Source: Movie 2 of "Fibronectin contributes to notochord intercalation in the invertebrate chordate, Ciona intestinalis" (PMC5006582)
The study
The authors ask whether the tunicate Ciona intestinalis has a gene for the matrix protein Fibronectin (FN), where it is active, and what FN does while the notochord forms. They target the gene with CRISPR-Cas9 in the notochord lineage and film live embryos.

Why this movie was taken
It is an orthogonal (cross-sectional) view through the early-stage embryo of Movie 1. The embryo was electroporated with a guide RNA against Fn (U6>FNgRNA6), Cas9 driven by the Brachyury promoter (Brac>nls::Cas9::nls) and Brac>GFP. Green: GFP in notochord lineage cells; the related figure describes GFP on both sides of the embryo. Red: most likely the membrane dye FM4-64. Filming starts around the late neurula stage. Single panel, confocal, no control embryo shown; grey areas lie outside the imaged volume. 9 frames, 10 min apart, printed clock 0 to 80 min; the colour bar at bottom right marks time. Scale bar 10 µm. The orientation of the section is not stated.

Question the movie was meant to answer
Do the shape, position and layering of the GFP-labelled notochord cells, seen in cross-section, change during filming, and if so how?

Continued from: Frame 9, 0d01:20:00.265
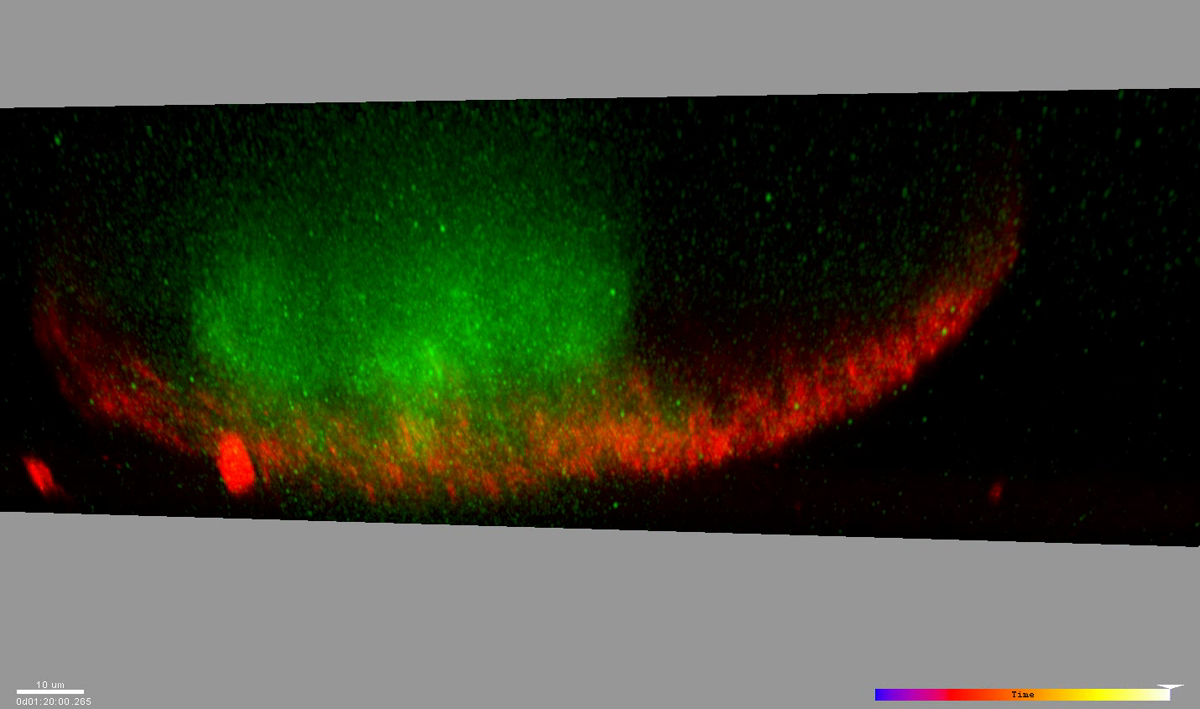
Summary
Ciona notochord cells normally narrow and fold as a plate beneath the neural plate, then interleave into a single-file rod, helped by surrounding matrix. Here Cas9 targets Fn in that lineage, but neither editing nor Fibronectin loss is shown.

At 0 min the notochord lineage forms a diffuse, broad domain under an open cleft, presumably the neural groove. The cleft narrows to a slit by 20 min, becomes a small enclosed space at 30 min, and is gone by 40 min, after which dye-marked tissue covers the midline, consistent with neural closure. Meanwhile the GFP core moves deeper, from about 17 µm below the midline surface at 0–10 min to about 26 µm at 50–60 min, and at 30 min the lineage is a shallow arch with its sides bent away from the neural tissue.

By 40 min the notochord domain has clear borders about 60 µm apart in the section, and it measures about 65 µm at 80 min. The section itself widens from about 127 to 146 µm. The face-on companion movie of this embryo explains much of this: the embryo turns by nearly 50° over 80 min while the section plane appears to stay fixed, so the cut goes from nearly square across the body to roughly 45° oblique. The body meanwhile lengthens and narrows.

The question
The movie answers this partly. The GFP-labelled domain changes from diffuse to bordered and then lobed, and its core sinks by several micrometres between 10 and 60 min. That sinking fits inward folding of the notochord plate with neural tissue rolling up above it, although embryo tilt and shifts in section level could contribute. Apparent width does not fall after 40 min, but this is not a measure of true breadth. Corrected as a strip cut on the slant, the domain would be about 55 µm from side to side at 40 min and 45 µm at 80 min, so slow convergence is possible. Layering is unresolved. The movie therefore shows neither normal nor failed intercalation, and without a matched control it cannot attribute anything to Fn.

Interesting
1. The midline covering appears to close (20–40 min) while the notochord core sinks (10–60 min). Neural rolling may push the notochord inward, or the notochord plate may fold by itself, even after Fn targeting. Confidence is moderate for closure and sinking, low for cause; closure normally runs from tail to head (PMC12752508), and a slight tailward slip of the section could exaggerate it. Test: film Fn-targeted and control embryos with neural and notochord membrane markers, resliced square to the axis at one body level, and stain for Fibronectin.

2. The notochord block ends nearer one flank, with a wide unlabelled region on the other side (60–80 min). The oblique cut probably runs from the tail-side flank through to the trunk, so unequal growth or spreading is not needed. Confidence is high for the embryo's turn, moderate that it explains the asymmetry. Test: reslice the original stack perpendicular to the body axis at each time.

3. GFP becomes lobed late, with a rounded lateral lobe and a central patch. These may be cell groups that remain separate, mosaic reporter uptake, or cells at different axial positions caught by one slanted plane. Confidence is low. An older bilaterally labelled embryo in the same study keeps a broad block while a few tail-ward cells lie in single file, so incomplete intercalation is plausible later. Test: add a notochord membrane marker, image at higher axial resolution, and genotype sorted GFP-positive cells for Fn mutations.

